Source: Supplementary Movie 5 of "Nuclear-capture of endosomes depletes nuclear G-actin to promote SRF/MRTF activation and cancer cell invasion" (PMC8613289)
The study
The authors use H1299 human cancer cells in culture to test how hepatocyte growth factor (HGF), which activates the receptor MET, affects the trafficking of another receptor, EphA2, and what this means for actin and gene expression.

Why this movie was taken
It is one of three films comparing conditions (wild-type EphA2, an EphA2 mutant, and wild-type EphA2 with RhoG knockdown). This is the mutant, labelled NLS2: basic residues in a predicted nuclear localisation sequence in EphA2's cytoplasmic part are changed. Green is the mutant EphA2-GFP; red is mCherry-Lifeact, which marks F-actin. Single panel, live Airyscan confocal, deconvolved. HGF (10 ng/ml) is added at the start of the movie; the methods give one image per minute for 40 min, and the file has 40 frames, but no clock is printed. The first frame carries the label 'nucleus' and a dotted line, presumably the nuclear edge near the green signal. No scale bar in the frames.

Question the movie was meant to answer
Where are the mutant EphA2 and F-actin after HGF, and does either signal change over time, including near the nucleus?

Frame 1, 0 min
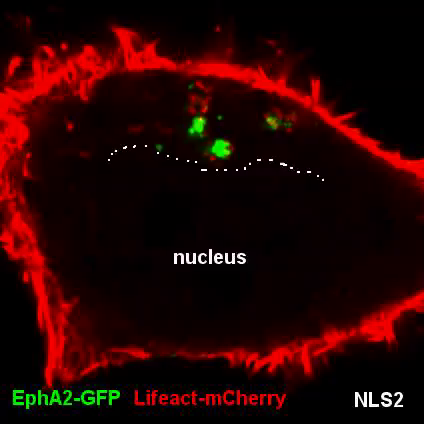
This H1299 cell can be read as two linked systems: a receptor moving through endosomes, and an actin cytoskeleton that receptor signalling can remodel. EphA2 is a membrane-spanning receptor tyrosine kinase that, in other work, is internalised and recycled in vesicles; HGF acting through MET can redirect that traffic. Receptors can signal from endosomes, and where they stop may determine where actin assembles. Actin assembly can in turn affect transcription, for instance by using up the G-actin that restrains the SRF coactivator MRTF. The NLS2 mutation tests whether EphA2's basic residues are needed to position it, or the actin it organises, at the nucleus.

As HGF is added, mutant EphA2 is already concentrated in a few juxtanuclear and cytoplasmic clusters, probably endosomal, the largest close to the marked nuclear edge. So the mutation does not exclude the receptor from this region, though one frame cannot show whether it is held there. The plasma membrane and nuclear interior show no clear EphA2 at this display setting. F-actin is mostly cortical, forming a dense rim with spikes and ruffle-like folds. Only small Lifeact patches lie beside the clusters, and no actin band follows the nuclear edge. These patches are the baseline for any response.

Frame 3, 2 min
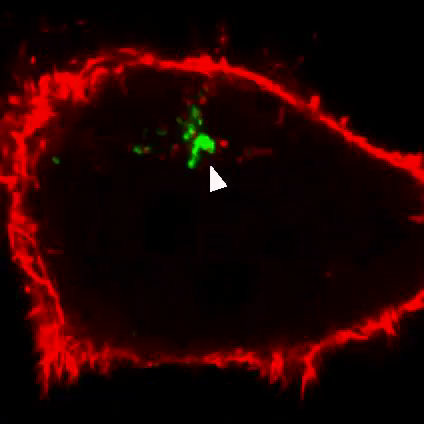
The mutant EphA2 compartment is still mobile and reorganising, so the altered basic residues have not frozen the receptor in place. Its two large juxtanuclear clusters keep their identity for the first minute. By 2 min the upper one has given way to small puncta, and the other has become a bent, elongated body whose tip reaches roughly the originally marked nuclear edge. This could be an endosome drawn into a tubule by microtubule motors, or several vesicles packed together. The smaller cluster away from the nucleus has already lost its EphA2 by 1 min, through dispersal or by leaving the optical section, while separate puncta appear toward the opposite cortex.

F-actin changes mainly at the periphery: the ruffled margin draws inward and some spikes shorten. This could be an early MET response or ordinary cortical turnover. Beside the receptor, Lifeact remains in small patches and forms no band along the nuclear edge, so proximity alone has not produced perinuclear actin so far.

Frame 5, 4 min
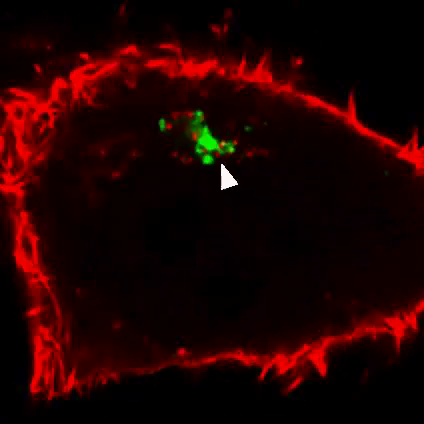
The mutant EphA2 stays beside the nucleus while its compartment is remodelled from minute to minute, as expected of endosomes that exchange and rearrange within a shared hub, perhaps near the microtubule-organising centre. The bent body stretches sideways at 3 min, then becomes a compact mass with rounded lobes and small satellites by 4 min. That favours closely packed vesicles over one stable tubule. A peripheral EphA2 punctum reaches the Lifeact-rich cortex at 3 min and is gone at 4 min; it may have recycled to the surface or left the optical section.

Lifeact puncta around the hub grow more numerous from 2 to 3 min and stay so at 4 min, some overlapping EphA2 satellites. They could be short branched-actin patches, which in other work help endosomes sort and divide (PMC3380866). Similar patches already flanked the receptor at 0 and 1 min, so this is a recovery from a dip rather than a clear response to HGF.

The cortex remodels more strongly: one corner opens into looping, ruffle-like folds, and spikes lengthen along the upper margin, consistent with MET-driven Rac signalling or ongoing turnover.

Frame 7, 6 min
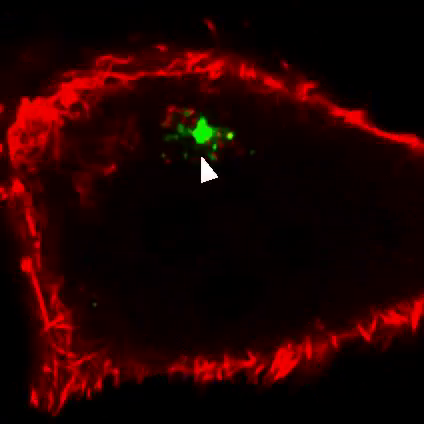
The mutant EphA2 compartment is consolidating around one core while small carriers surround it, as expected of a sorting hub where endosomes fuse or cluster and others bud off. The lobed mass draws into an oblong body at 5 min and a compact core by 6 min, when the larger satellites give way to finer, scattered puncta. Vesicles moving through the optical section could look similar, so net fission or fusion is unproven. The core stays in the juxtanuclear region, with no clear EphA2 inside the nucleus.

Lifeact lies among the satellites rather than coating the core. Its overlap with EphA2 is greatest at 5 min, when patches cover satellites at both ends of the oblong body, and falls by more than half at 6 min, when one satellite still overlaps it strongly. These may be brief actin patches on endosomes, assembled as the hub reorganises.

At the cortex, the open ruffle loops collapse into a dense actin mass by 5 min and the upper spikes shorten, while by 6 min the lower margin gains many short protrusions. Actin assembly is thus shifting around the edge, and a faint meshwork behind the dense corner could be dorsal ruffling or a small focus change.

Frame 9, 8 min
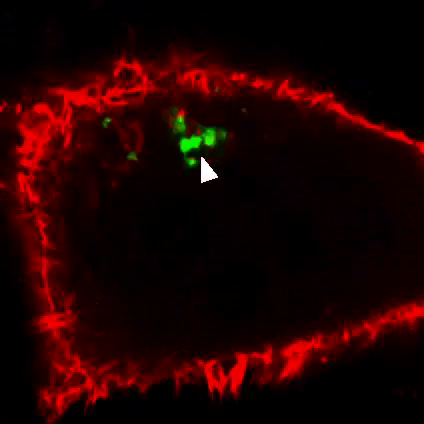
The mutant EphA2 hub is coming apart again, so the single core at 6 min was a passing arrangement rather than lasting consolidation. The core becomes two joined lobes with trailing puncta at 7 min, then several separate bodies by 8 min, still beside the nucleus. This again fits clustered endosomes being pulled apart and regrouped, probably by microtubule motors.

Two EphA2 structures now lie nearer the actin-rich corner, where only a faint punctum was visible at 7 min. They may be carriers leaving the hub or newly internalised receptor; one-minute sampling cannot tell. One touches a faint Lifeact loop that sharpens at 7 min and narrows by 8 min, perhaps a dorsal ruffle or forming macropinosome, both known HGF responses in other cells.

Lifeact beside the hub is reduced to a few patches, one capping an EphA2 body, with no band along the expected nuclear edge. Meanwhile the dense cortical corner loosens into folds and the upper margin forms a new looping ruffle, so the clear actin remodelling remains peripheral.

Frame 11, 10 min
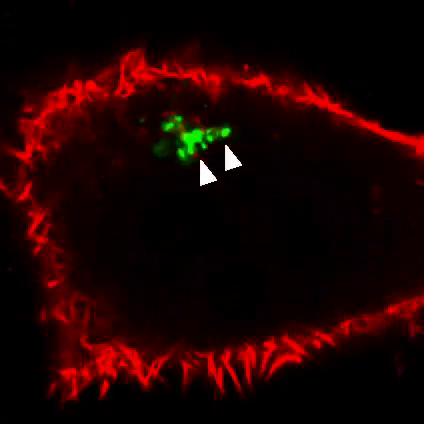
The mutant EphA2 hub shifts from a few large bodies to a branched array, suggesting that its endosomes are being spread along tracks while staying tethered to one juxtanuclear site. At 9 min two bright bodies sit together and a third lies to one side, joined by a thin EphA2 bridge; by 10 min an irregular core carries a beaded arm ending in a punctum. The arm could be a tubule dividing into carriers or vesicles lined up on a microtubule. A dim, blurred body beside the core is probably partly out of focus, so apparent changes in EphA2 amount remain uncertain.

The two outlying EphA2 structures no longer persist as a pair: only faint puncta remain nearer the hub, compatible with inward transport but not traceable. The neighbouring Lifeact loop also fades, so it was short-lived.

Lifeact puncta still dot the hub without forming a nuclear-edge band. At the cortex, the lower margin develops a row of slanted spikes, while the formerly continuous side margin breaks into short bundles, probably reflecting local actin rebuilding.

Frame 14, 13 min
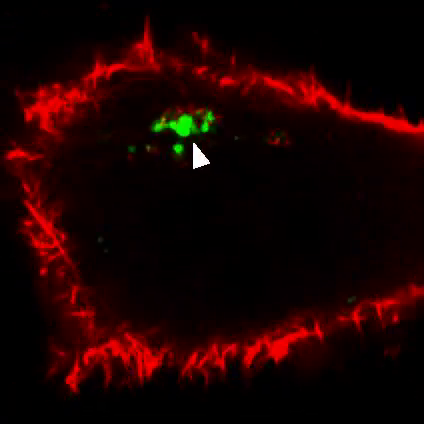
The mutant EphA2 hub now shows a clearer cycle of extension and regrouping, consistent with endosomes being pulled along tracks yet retained at one site. The branched array aligns into a band with a tapered arm at 11 min, then contracts around a core by 12–13 min. A separate EphA2 body on the nuclear side becomes two-lobed at 12 min and a single round punctum at 13 min; fission, retraction or movement out of the section could explain this. It gives no sign of receptor entering the nucleus.

A Lifeact cluster with faint EphA2 appears away from the hub at 11 min and remains through 13 min, outlasting earlier patches. It may be actin on a group of endosomes. A faint EphA2 streak toward it at 12 min hints at exchange. At the hub itself, Lifeact patches line the face toward the upper cortex by 13 min, so actin there gathers on the side away from the nucleus.

At the cortex, the lower spikes shorten into folded clumps, while the side margin assembles a long, straight bundle by 13 min, perhaps a shift from protrusion toward contractile actin.

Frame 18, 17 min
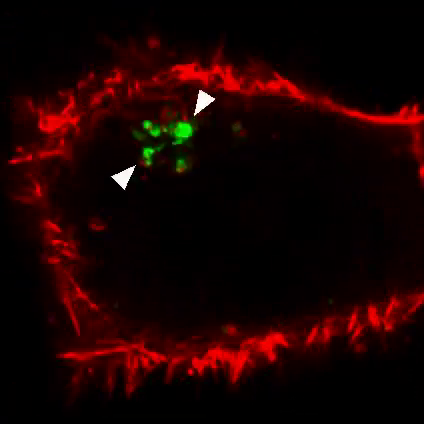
The mutant EphA2 hub opens from a compact band into a looser, roughly ring-shaped group, so the regrouping seen at 12–13 min was again temporary. Its brightest core persists while the side arm breaks up at 14 min; at 15 min dimmer bodies scatter on the nuclear side, then gather by 16–17 min into clusters around an EphA2-poor gap. Vesicles moving along tracks around a shared organising centre would fit, though bodies entering the optical section may contribute.

The outlying Lifeact–EphA2 cluster lies closer to the hub by 17 min. If it is the same structure throughout, it is probably an endosomal group moving inward. Lifeact puncta touch several hub bodies, but neither they nor EphA2 extend along the nuclear edge.

At the cortex, the upper margin forms loops and crossed bundles, then dense folds. The straight side bundle breaks into short spikes by 14 min, weakening my suggestion of a lasting contractile shift there, while another long bundle forms at the lower corner.

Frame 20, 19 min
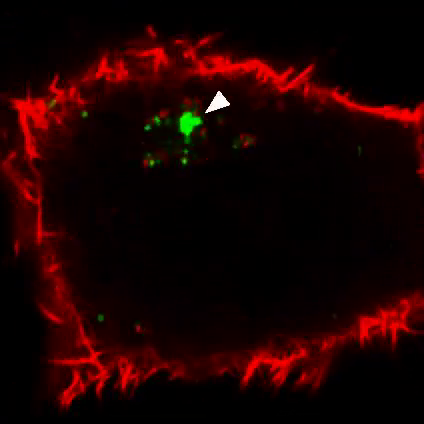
The mutant EphA2 hub is shedding its outer ring while keeping its core, so the receptor becomes concentrated in one endosome or tight endosomal group. The core stays bright and becomes lobed, with a short tail pointing to a punctum by 19 min, whereas the satellites on the nuclear side and toward the dense cortical corner shrink at 18 min and are small puncta by 19 min. Their receptor may have joined the core, dispersed in small carriers or left the optical section. A faint EphA2 streak between hub and corner at 18 min, then two puncta nearer the corner at 19 min, would fit outward recycling, though new internalisation is possible.

Lifeact overlaps a satellite at 18 min and borders several puncta at 19 min, without a nuclear-edge band. The outlying cluster nearly fades at 18 min and reappears no closer, weakening my inward-movement reading.

At the side margin, short spikes give way to long bundles, first below, then near the corner, so bundling there recurs.

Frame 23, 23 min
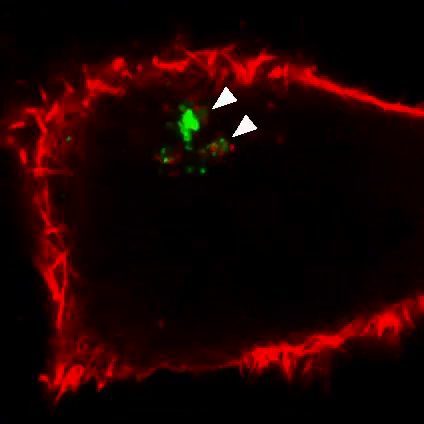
The mutant EphA2 hub keeps one persistent core while smaller carriers regroup on its nuclear side, so receptor is still moving even though its main store stays put. The core stretches into an elongated body by 22–23 min; satellites flanking it toward the dense corner at 21 min are gone by 23 min, when two loose groups lie between it and the nucleus. The outlying Lifeact–EphA2 cluster appears closer to the core from 21 min, reviving my inward-transport reading, though a replacement group is possible. The authors' second arrowhead marks this mixed group at 23 min. Its interspersed Lifeact and EphA2 suggest actin patches among endosomes, still without a nuclear-edge band.

Isolated EphA2 puncta near the upper and lower cortex disappear by 23 min, after recycling or leaving the section.

At the side margin, the straight bundle gives way to crossed, angled bundles. The upper edge's far stretch smooths into a taut cable, and lower spikes condense into a thicker band, so local protrusion and bundling continue to trade places.

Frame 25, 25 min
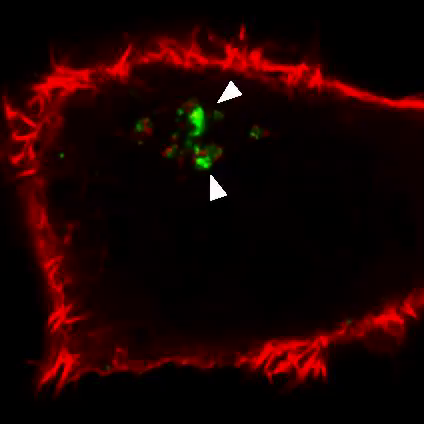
The mutant EphA2 hub is splitting its store between two sites: the single core has become a slimmer, curved body with a second bright cluster on its nuclear side. A bead is distinct below the core at 24 min, and the new cluster is bright by 25 min, where only dim puncta lay before. Transfer from the core would fit, but regrouped puncta or endosomes entering the section could look the same. The authors' lower arrowhead now marks this cluster.

Small groups of mixed EphA2 and Lifeact also flank the hub by 25 min. On the corner side, faint Lifeact at 24 min precedes clear EphA2, perhaps as one endosomal group comes into focus. The opposite group appears while the inner mixed group remains, so several groups now seem likelier than one travelling cluster. Actin stays patchy around these bodies, without a nuclear-edge band.

At the cortex, the side margin's crossed bundles give way to a diffuse band with short spikes, while the lower margin's spikes spread into a slanted fan, so actin remodelling remains local.

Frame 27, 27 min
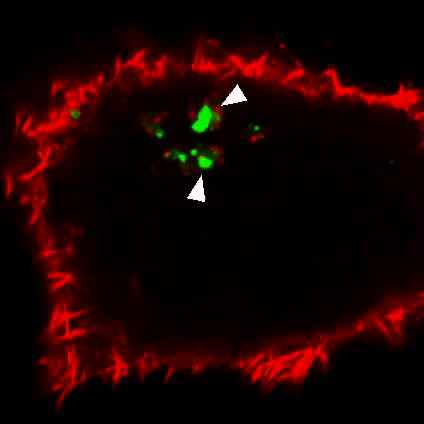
The mutant EphA2 is holding in two stores, which supports the split seen at 25 min. The beads bridging them are gone by 26 min, leaving a gap. The core rounds up and then lengthens by 27 min, while the nuclear-side cluster condenses into a round body, accompanied by one bead at 26 min and two at 27 min. Local fusion or tight packing would explain this, although the brighter signal could partly reflect focus.

Actin around the receptor rises briefly: the Lifeact patches bordering both stores and the flanking groups nearly double in area between 26 and 27 min while cortical Lifeact holds steady. This fits a burst of actin assembly on or beside endosomes, though EphA2 also brightens, so a local focus change could contribute. The flanking groups keep patchy Lifeact at 26 min when their EphA2 is faint, so actin there may outlast individual receptor carriers.

An EphA2 body appears within the dense cortical corner at 27 min, either arriving for recycling or newly internalised.

The cortex changes mostly between 26 and 27 min: the upper cable becomes kinked and clumped, while the smooth lower margin sprouts short spikes, consistent with renewed local protrusion.

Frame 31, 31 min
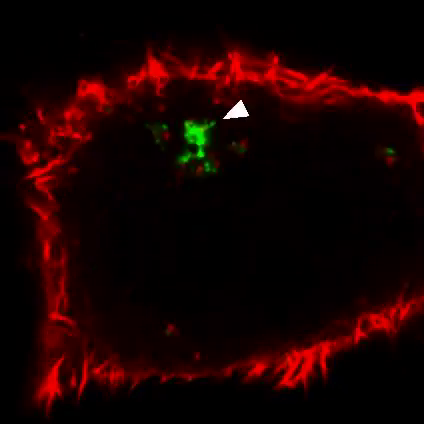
The mutant EphA2 hub loses its second store and then opens its core, so the split seen at 25–27 min was another temporary arrangement. The nuclear-side body stays compact at 28 min, grows a wispy tail at 29 min, and by 30 min has given way to dim puncta with Lifeact among them. By 31 min the core is branched and a beaded EphA2 stalk reaches the scattered puncta, suggesting tubulation or vesicles strung along a track.

Actin beside the receptor falls away at the same time. The Lifeact patches lose more than half their area from 27 to 28 min and are down to about a third by 29–31 min, so the 27 min rise was a brief burst. The EphA2 core is still bright and cortical Lifeact has not dimmed, which argues against bleaching or a general focus shift; the endosomal patches have probably disassembled, or moved out of the section with their carriers.

The EphA2 body in the cortical corner is gone by 28 min, and small mixed EphA2–Lifeact groups appear far from the hub at 31 min.

At the cortex, the side margin's short spikes align into long bundles from 29 min, while the dense corner loosens into ruffle-like loops by 31 min, again placing bundling and protrusion side by side.

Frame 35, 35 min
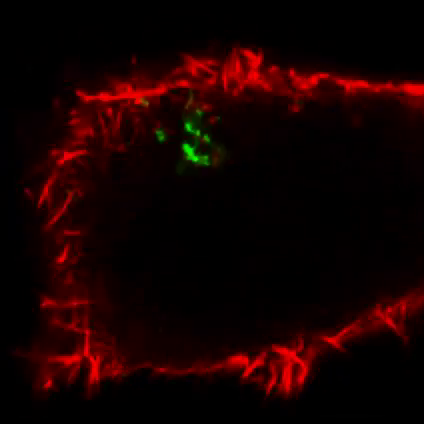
The mutant EphA2 hub now loses its dominant core and spreads its receptor along a chain, so even the longest-lived store was temporary. The core rounds up at 32 min, stretches toward a second bright body at 33 min, and is a dim patch with scattered puncta by 34 min. By 35 min a curved body on the nuclear side is brightest. Transfer along tracks would fit, but the dip and recovery in brightness suggest that focus contributes. A thin EphA2 streak toward the upper cortex and a punctum touching its actin bundle at 35 min could be recycling carriers or new uptake.

The distant mixed groups are gone by 33 min. Lifeact patches around the hub are now few and dim and do not recover when EphA2 brightens again at 35 min, so actin beside the receptor remains low rather than following its brightness.

At the dense corner, ruffles form closed loops at 33–34 min, perhaps macropinocytic cups, though no internalised vesicle follows. A straight bundle with fine spikes behind it replaces them by 35 min, while the side margin's long bundles break into separate, angled rods.

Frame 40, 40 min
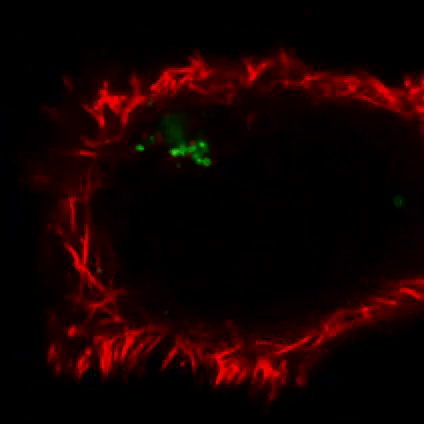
The mutant EphA2 hub rebuilds a bright core by 36 min, so the loss at 34–35 min was reversible regrouping or a focus dip, not dispersal. At 37 min it stretches toward the upper cortex as several rod-like bodies, perhaps tubules or vesicles in line, which separate into two linked bodies by 38–39 min and a beaded chain by 40 min. The upper body is then only a haze, probably out of focus. A dim EphA2 body far from the hub at 40 min may be a vesicle entering the section; it is not evidence of nuclear entry.

Lifeact beside this bright receptor store is nearly absent at 38 and 40 min and sparse at 39 min, so EphA2 here can collect beside the nucleus with little actin around it.

The lower margin's thin cable sprouts slanted spikes from 37 min, while the side margin's rods give way to long crossed bundles and a small EphA2 punctum lies beside them at 39–40 min. The upper part of that margin keeps drawing inward.

Over 40 min, this cell keeps mobile mutant EphA2 beside the nucleus and remodels cortical actin, but the Lifeact patches near EphA2 never clearly exceed their starting level and end lower. One cell cannot show that the mutation causes this.

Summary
EphA2 is a surface receptor that moves through endosomes, and in other cells it recycles through a compartment near the centrioles (PMC4560775). In this cell, mutant EphA2 already occupies juxtanuclear, probably endosomal clusters at 0 min, so their position does not depend on a visible HGF response. The hub then regroups repeatedly: it is compact at 6 min, separate bodies at 8 min, a loose ring at 17 min, two stores at 25–27 min, dim scattered puncta at 34 min, and a bright core again at 36 min that becomes a beaded chain by 40 min. Microtubule motors probably move these endosomes around a shared site, while smaller carriers come and go, some near the cortex. Lifeact forms small patches among the EphA2 bodies. They are most extensive early (0–6 min), flare briefly at 27 min, fade from 28 min and are nearly absent at 38 and 40 min. F-actin remodels mainly at the cortex, where ruffles, spikes and long bundles replace one another throughout. Without an untreated cell, the cortical changes cannot be assigned to HGF.

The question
Mutant EphA2 stays mostly beside the nucleus, changing arrangement rather than clearly accumulating or dispersing (0, 8, 17, 27 and 40 min); focus shifts make its total amount uncertain. Neither signal clearly enters the nucleus, which stays visible as a Lifeact-poor area next to the hub. F-actin is mainly cortical. Near the receptor, Lifeact does change, but there is no sustained increase after HGF: patches cover about 8% of the area around EphA2 at 1–6 min and 2% in the last five minutes. Cortical Lifeact also dims, by about 30% overall, but holds steady at 27–31 min when the patches shrink to a third, so bleaching alone does not explain their loss.

The companion films put this in context. The wild-type cell shows no continuous nuclear-edge band either; its Lifeact forms brighter, denser patches among EphA2 vesicles, which fluctuate but persist (about 13% early, 14% at the end). With RhoG knocked down, they fall from about 8% to 3%. This is consistent with the mutant failing to sustain actin around juxtanuclear EphA2, but it is one cell per condition, with different starting levels and display settings. A later paper describes an EphA2 NLS mutant as preventing nuclear capture of endosomes (PMC13521514); this movie shows that a mutant hub can lie beside the nucleus, and cannot tell whether it is physically attached.

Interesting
First, the hub breaks up and re-forms without leaving the juxtanuclear region (6–8, 25–31, 34–36 min). Endosomes may be tethered near the microtubule-organising centre while motors pull on them. I am fairly confident of the regrouping, less of its cause. Fast volumetric imaging with labelled microtubules, and nocodazole, would test it.

Second, actin beside EphA2 comes in bursts: Lifeact patches nearly double between 26 and 27 min and lose more than half by 28 min, while the cortex is unchanged. Branched actin may assemble briefly to sort receptor from endosomes. Confidence is moderate for the burst and low for its cause, because local focus could contribute. Endosome and WASH markers, with Arp2/3 inhibition, would test this.

Third, the cell changes shape. The side margin alternates between spikes and long bundles (13–14, 17–19, 29–35 min) and its actin moves inward, mainly at 3–15 and 31–40 min, by about a tenth of the field width, while the far upper margin advances by a similar amount. The lower corner and lower margin stay nearly in place, so stage drift alone cannot explain it. The nucleus also shifts away from the retreating side while the hub does not follow. The cell may be starting to migrate; whether HGF drives this needs an untreated control, with myosin II and adhesion markers.

